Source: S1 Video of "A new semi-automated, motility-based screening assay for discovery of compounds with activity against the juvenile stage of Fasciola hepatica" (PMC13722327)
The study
The authors set up a drug-screening assay on newly excysted juveniles (NEJ) of the liver fluke Fasciola hepatica. Juveniles released from metacercariae in the laboratory are placed in 384-well plates, imaged live at 37°C, and scored from pixel changes between successive images.

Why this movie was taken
It belongs to the setting-up of the assay and illustrates the imaging and the image subtraction. It shows one representative well with five juveniles. No drug is mentioned for this well; it is probably medium only, and the strain is not stated. Left: the microscope images, unstained and without a fluorescent marker. Right: the subtraction of pixel intensities between subsequent images, where dark marks on white appear to be the pixels that differ. The printed clock runs from 0 to 235 s, about four minutes; frames are probably 5 s apart, as in the paper's interval test. No scale bar.

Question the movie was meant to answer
What, if anything, does each juvenile do over four minutes, in shape and in position, and how does this appear in the subtraction image?

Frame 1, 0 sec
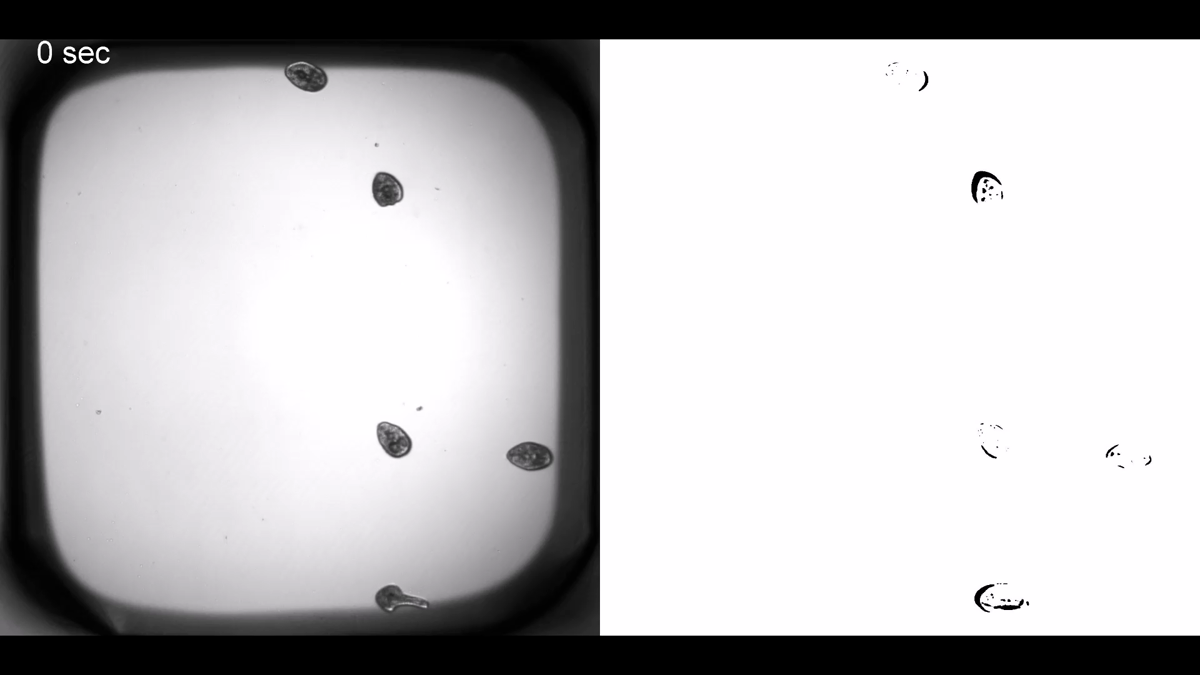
Five newly excysted juveniles lie in the well, each a flattened worm with a spiny syncytial tegument over circular, longitudinal and diagonal muscle, plus an oral and a ventral sucker. Juvenile flukes have no rigid skeleton: muscle works against fluid-filled tissue, so circular contraction lengthens and thins the body while longitudinal contraction shortens and widens it. Coupled to sucker grip, that cycle becomes crawling; in a host it carries the juvenile through the gut wall toward the liver. The assay asks how much of this neuromuscular activity shows as pixel change, which a drug could later reduce.

At this moment the worms are in different phases. Four are short, compact ovals, consistent with longitudinal muscle being shortened, their mottled interiors probably gut and parenchyma. The one by the lower wall has a rounded body and a thin process. Its thickest subtraction mark is a crescent around the rounded end, so that end is probably moving forward and the process is probably a trailing rear, although one frame cannot exclude a probing front. A compact shape does not mean stillness: the upper of the two mid-well ovals also leaves a thick crescent, so it is changing outline or shifting between successive images. The other three leave only thin, broken arcs and specks, suggesting slight movement. One interval cannot separate reshaping from crawling.

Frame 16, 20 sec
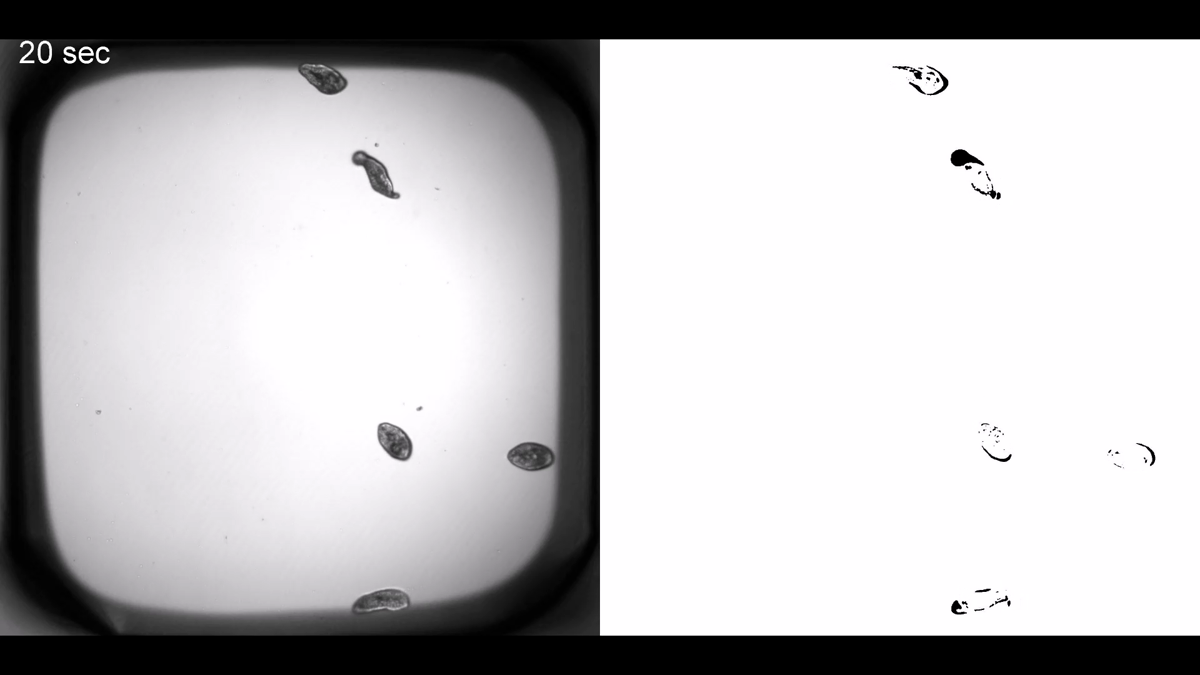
Three juveniles now crawl by stretching and shortening, while two stay almost in place. The upper-wall worm completes a stride: it draws out along the wall, its leading end swells by 10–15 s, and its thin rear is pulled in by 20 s, leaving it under half a body length farther on. Circular muscle probably drives fluid forward, then longitudinal muscle hauls up the rear; sucker anchoring is plausible but unresolved. The upper mid-well worm stretches by 5 s, is compact at 10–15 s and extends a knobbed end again by 20 s, with modest net advance.

The lower-wall worm progresses away from its thin process, which confirms that the process was a trailing rear.

The two quiet ovals show only faint edge changes, suggesting low-amplitude contractions. In the subtraction, extending ends leave solid patches. At 5 s the mid-well worm marks both ends, so the signal captures reshaping as well as travel.

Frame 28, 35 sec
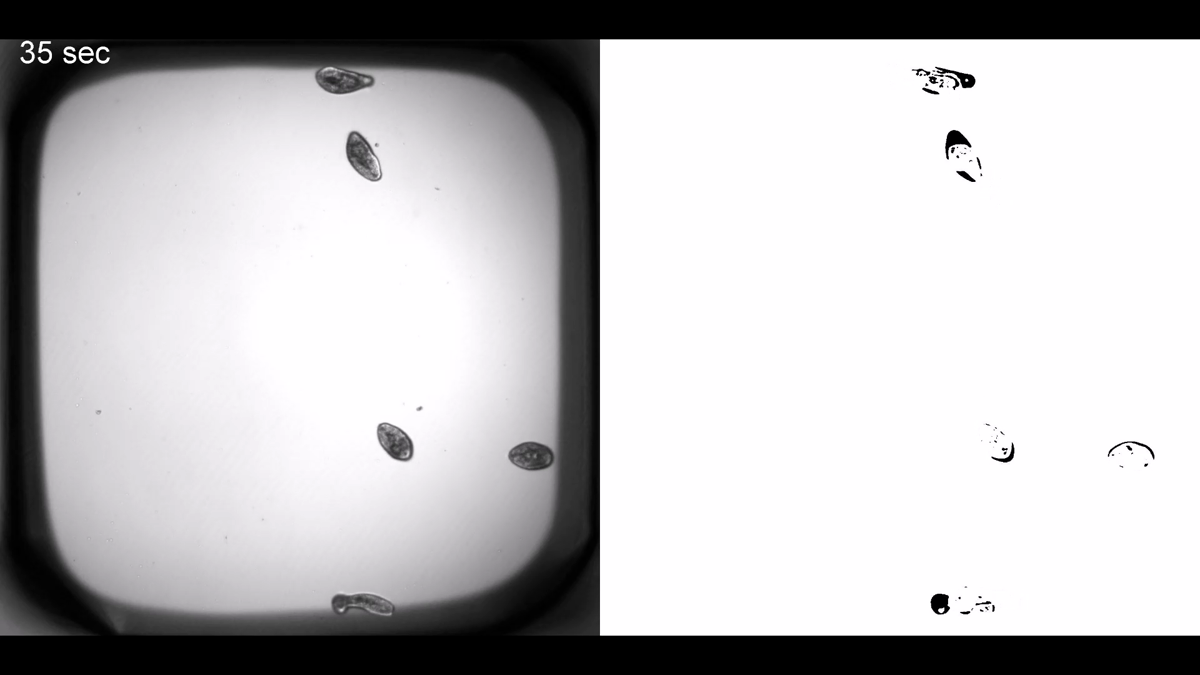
The three active juveniles keep crawling, and the upper mid-well worm now shows a stride clearly. Between 20 and 25 s its knobbed front swells into a bulb as the rear thins to a stalk; the bulb advances by 30 s with the stalk still trailing, and by 35 s the stalk has been absorbed into a smooth, still elongated oval about half a body length ahead. Rear circular muscle probably squeezes tissue and fluid forward, then longitudinal muscle shortens the stalk. This fits earlier work, which describes normal juvenile motility as waves of circular contraction passing from front to rear (PMC4730779). The lower-wall worm passes through the same bulb-and-stalk shape at 30 s and has a new leading knob at 35 s; the upper-wall worm also pushes out a narrow front.

The two ovals stay in place, but their thin arcs switch sides independently, favouring small contractions or rocking over stage drift.

Newly covered ground leaves solid patches while the vacated stalk leaves little, so the subtraction probably registers mainly darkening and underreports rear retraction.

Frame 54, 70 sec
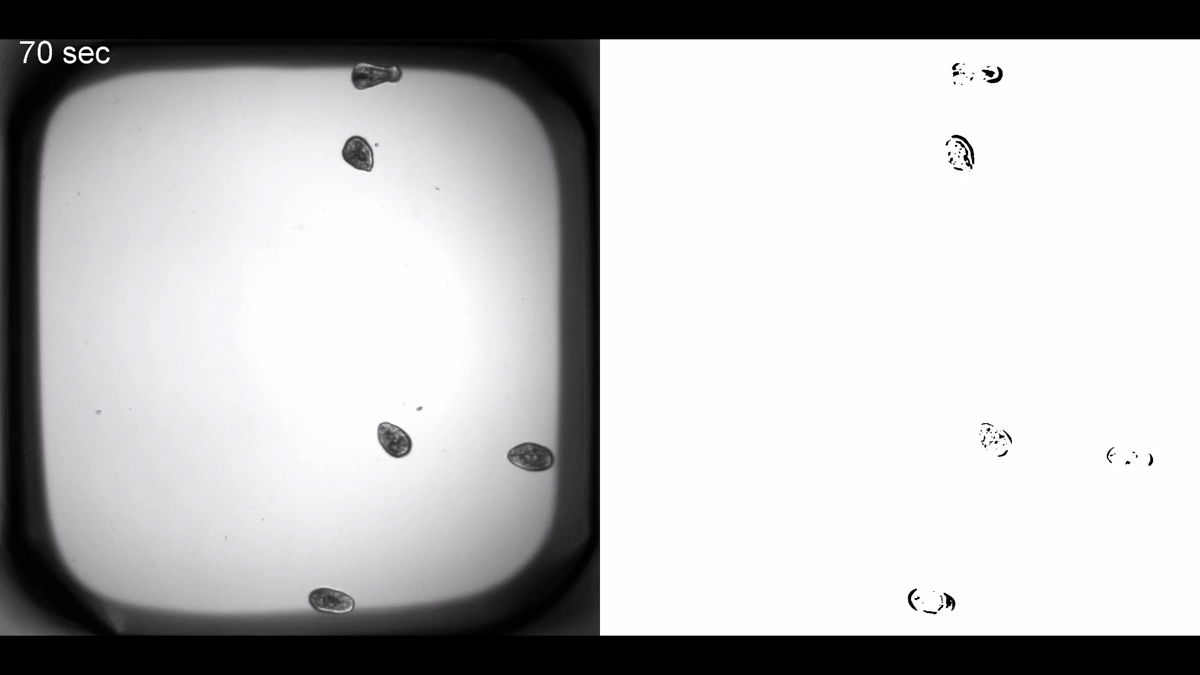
The two wall-side crawlers keep travelling, but the upper mid-well juvenile stops advancing while its muscles stay active. It holds an oval until 50 s, pushes a blunt lobe out to one side at 55 s, is a bulb with a tapering end at 65 s and a short, compact body at 70 s, almost where it began. Unequal longitudinal contraction on its two sides probably bends it; this may be probing or a failed turn.

The lower-wall worm gathers up the knob it had at 35 s, throws out another at 50 s, then passes through a full bulb-and-stalk stride at 60 s and draws in the stalk by 65 s, for a net gain of about 0.7 body lengths. The upper-wall worm gains similarly, but at 45 s its thin rear stretches backward, suggesting weak grip there. That rearward extension and the sideways lobe both leave solid patches, so the subtraction scores movement regardless of progress.

The quiet ovals remain in place; their marks nearly vanish at 50 s, then return, consistent with intermittent weak contractions.

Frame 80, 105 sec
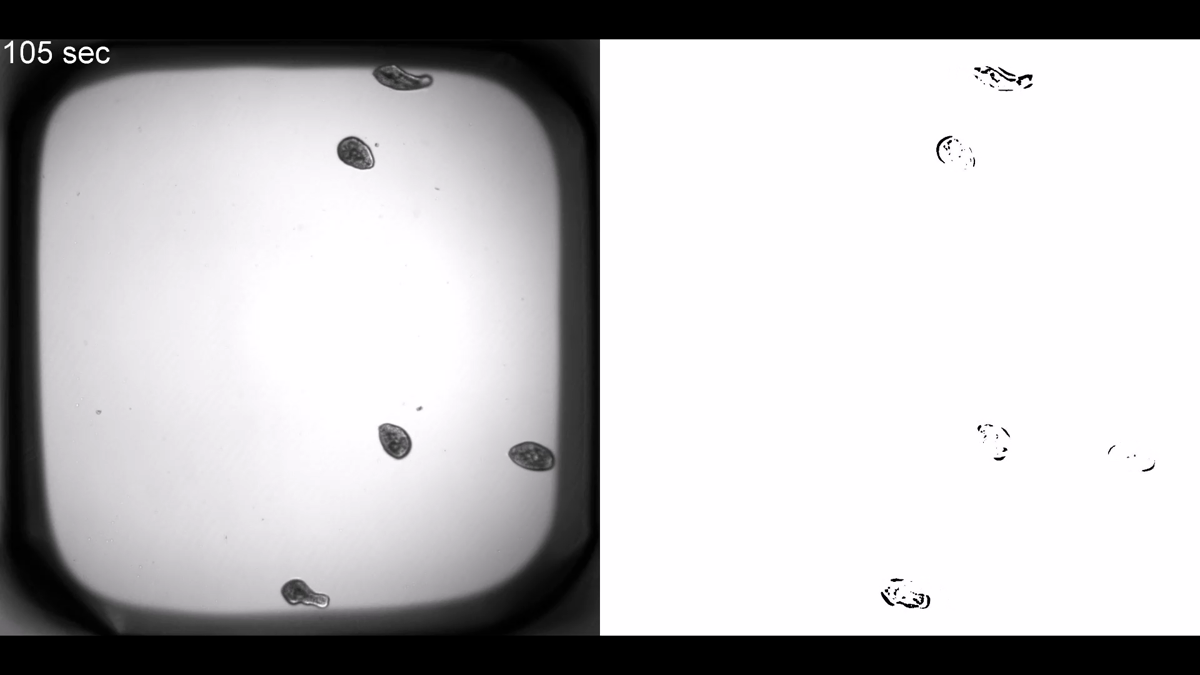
The two wall-side juveniles keep crawling with irregular strokes, while the upper mid-well worm has settled into small movements in place. The lower-wall worm is a bulb with a trailing stalk at 75 s, then at 80 s reaches a narrow front away from the wall. It gathers into a compact body by 90 s, is bulb-and-stalk at 95 s, shortens at 100 s and forms bulb and stalk again by 105 s, about two-thirds of a body length ahead. Its stalk tip slips backward by nearly a quarter of a body length at 95 s, so part of that stroke is lost. The bent reach is probably exploratory, steered by unequal longitudinal contraction.

The upper-wall worm shortens at 75 s, then elongates at both ends by 80 s, leaving solid patches at each; its rear again seems poorly anchored, so some effort is lost. It rounds up, stretches, and gains over half a body length by 105 s.

The upper mid-well worm only flexes its outline. The lower mid-well oval is slightly longer at 90 s and shorter at 100 s, when speckles fill its interior, supporting weak contractions that shift internal tissue without travel. The right-wall oval is nearly silent at 85–90 s, then stirs again, so a brief quiet spell does not mean paralysis.

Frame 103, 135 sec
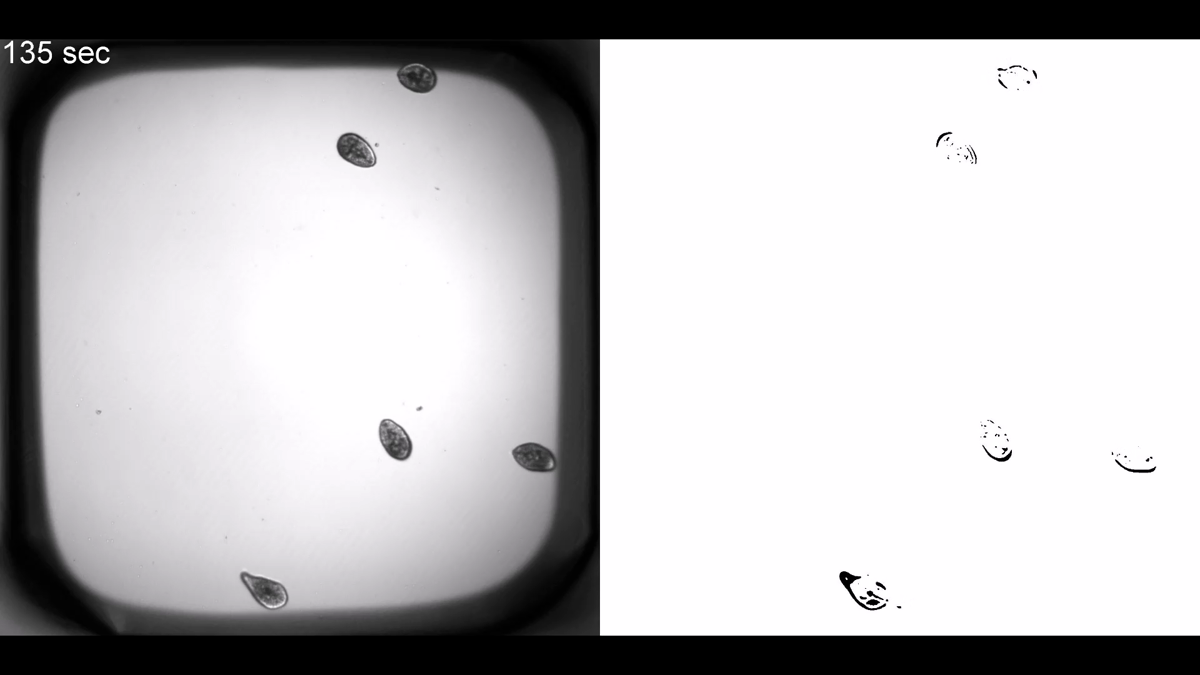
The lower-wall juvenile now crawls faster than before, covering nearly a body length, because its strokes follow one another with little wasted motion: its rear slips back by only about a tenth of a body length in all. It arches its narrow front toward the wall at 110 s, swells into a bulb on a thin stalk by 115 s and gathers in the rear by 120 s. It repeats the bulb and stalk at 125–130 s, then is compact again at 135 s with a new narrow front reaching away from the wall. Probing to both sides supports the exploratory reading.

The upper-wall worm rounds up against the wall at 110 s, stretches at 120–125 s and shortens again, but gains only about a third of a body length.

The upper mid-well worm flexes in place. The lower mid-well oval pushes out one end at 110 s, probably through relaxed longitudinal muscle and circular tone, and its long axis swings by about 10°. It keeps most of that turn to 135 s, so it can reorient without travelling.

At 135 s the resting upper-wall crawler leaves only a thin, broken ring, while the right-wall oval, almost silent at 130 s, leaves a thick arc. A single interval can therefore misrank worms caught between contractions.

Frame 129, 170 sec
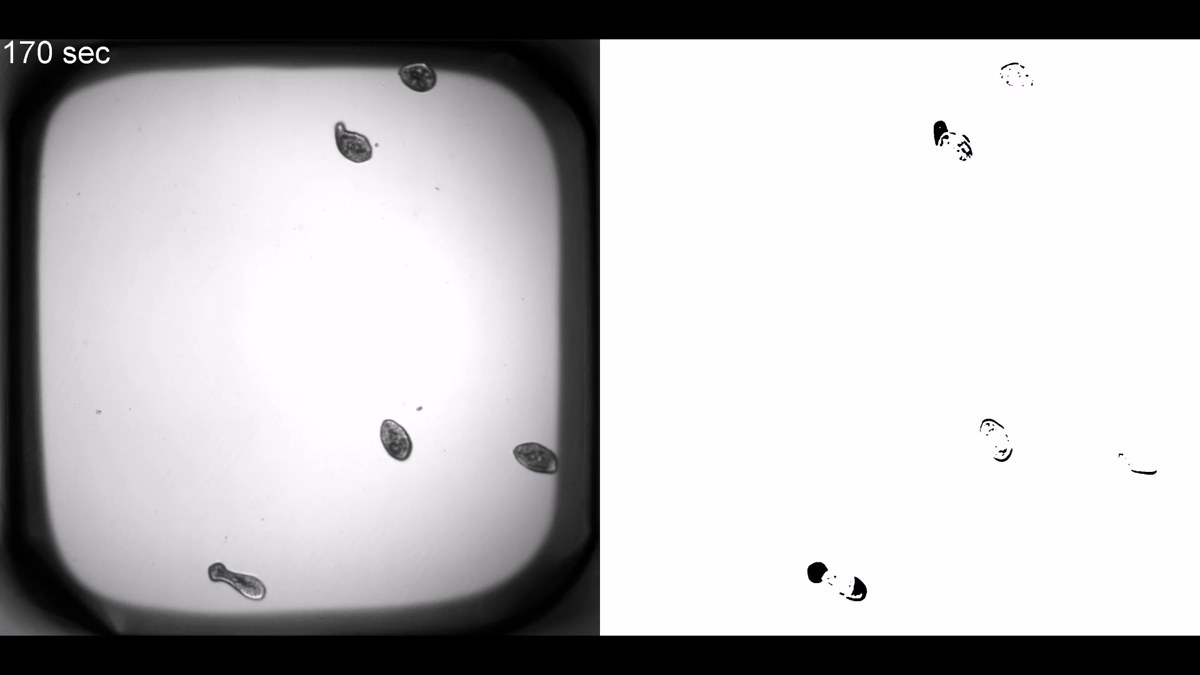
The upper mid-well juvenile breaks a long pause: after flexing in place until 165 s, it pushes out a narrow, knobbed end by 170 s while its main body barely moves. Local circular contraction probably squeezes fluid into this end. The worm therefore kept its capacity for large movements throughout the pause; whether this begins a stride or only a probe is unclear.

The lower-wall worm keeps crawling but slows to about two-thirds of a body length. It extends a knobbed front at 140 s and gathers up by 145 s, forms a bulb and stalk at 150–155 s, reaches a new narrow front away from the wall at 160 s and is almost round at 165 s. It then lengthens at both ends by 170 s, so some of its effort goes backward, probably through weak rear grip. Both ends leave solid patches while the vacated flanks leave little, supporting the darkening-only reading.

The upper-wall worm elongates at 140 s and shortens by 170 s with no clear net advance. The two quiet ovals continue weak, intermittent contractions, the right-wall one silent or nearly so at 160–165 s.

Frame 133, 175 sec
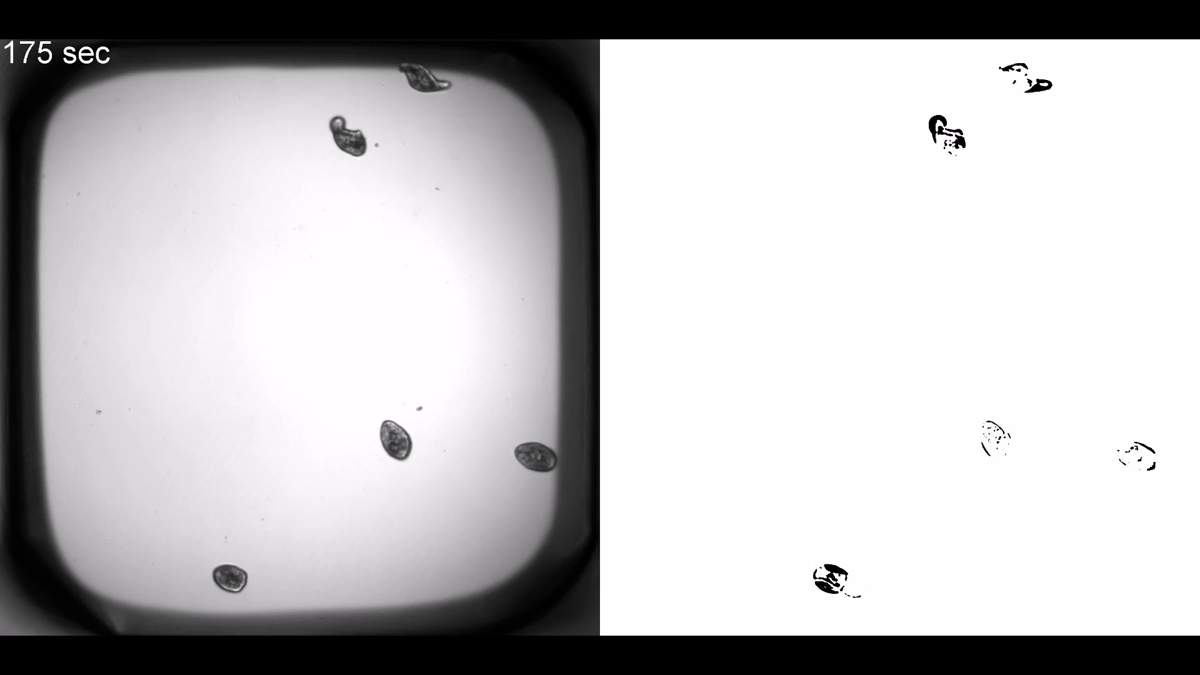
The upper mid-well juvenile turns its new extension into a small advance: the knobbed end reaches farther and hooks sideways, and the main body now follows by roughly a quarter of its length. This favours the start of a stride over a pure probe. The hook probably comes from stronger longitudinal contraction on one side, while the following body suggests that the front has some grip.

The lower-wall worm does the opposite, collapsing from a dumbbell to a compact oval within 5 s. Its rear is drawn in much farther than its front slips back, so longitudinal shortening against a better-held front probably recovers part of the earlier rearward stretch. Its widened flanks leave solid patches but its vacated rear only a broken line, again supporting the darkening-only reading.

The upper-wall worm switches from compact to drawn-out, sending a thin, tapering end along the wall, so its lack of advance was not inactivity. The two quiet ovals stay in place with weak edge and interior changes.

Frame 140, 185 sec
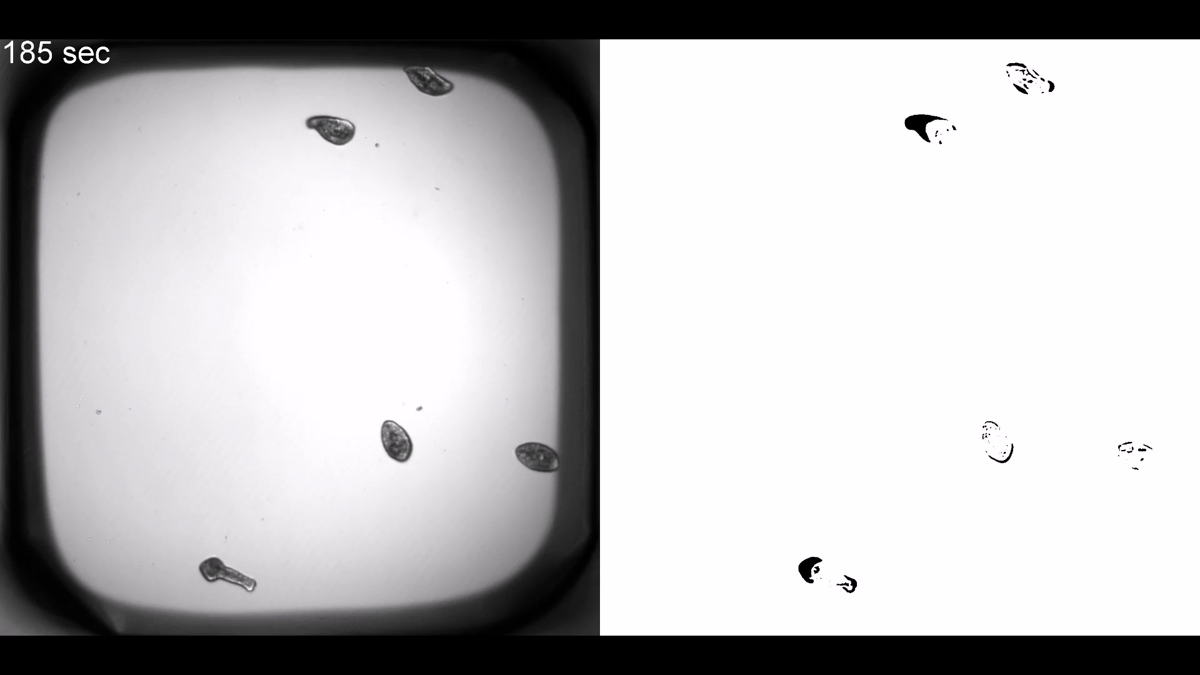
The upper mid-well juvenile completes the stride it began and at once starts another in a new direction. By 180 s its hooked front has been absorbed into a compact oval, with the main body drawn up toward it, as expected if longitudinal muscle shortens against a gripping front. By 185 s a tapered front reaches off to the side, and the body has advanced nearly half a length since 175 s. The new front points to the opposite side from the earlier hook, so the hook was more probably part of side-to-side probing than the first half of this turn.

The lower-wall worm goes from compact oval to bulb and stalk again: a small rear nub appears at 180 s, then the bulb moves forward while the thin stalk stretches slightly backward. Both ends leave marks, so rear grip again looks weak.

The upper-wall worm fills its thin front into a bulb behind a slight waist at 180 s. By 185 s the waist is gone and the front tapers again, but the body is only slightly shorter and has gained little along the wall. The two quiet ovals hold position with weak edge and interior changes.

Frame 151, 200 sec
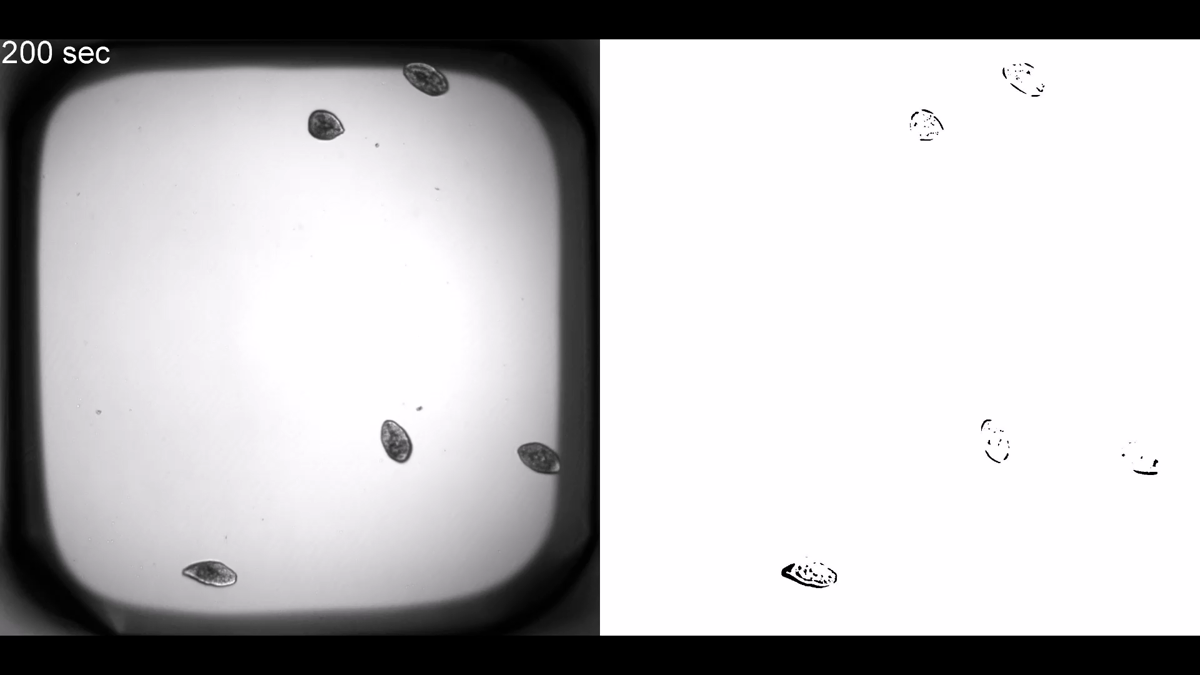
The upper mid-well juvenile spends most of its new reach without gaining ground, while the lower-wall worm turns a similar reach into travel. By 190 s the mid-well worm's tapered front reaches farther and its rear creeps up behind. By 195 s the front has been pulled back and the worm is a round, darker body, only about a quarter of a body length ahead of 185 s. Longitudinal muscle probably shortened against a front that had lost its grip, thickening the body. It then pauses, leaving a broken ring at 200 s. The withdrawn front leaves almost no mark, so darkening-only scoring also misses front retraction.

The lower-wall worm draws in its stalk by 190 s while already narrowing a new front, becomes oval at 195 s and tapers forward again by 200 s, gaining over a third of a body length.

The upper-wall worm shortens at 190 s and partly re-extends, with one end held, making no clear advance. The two quiet ovals stay in place with weak edge changes.

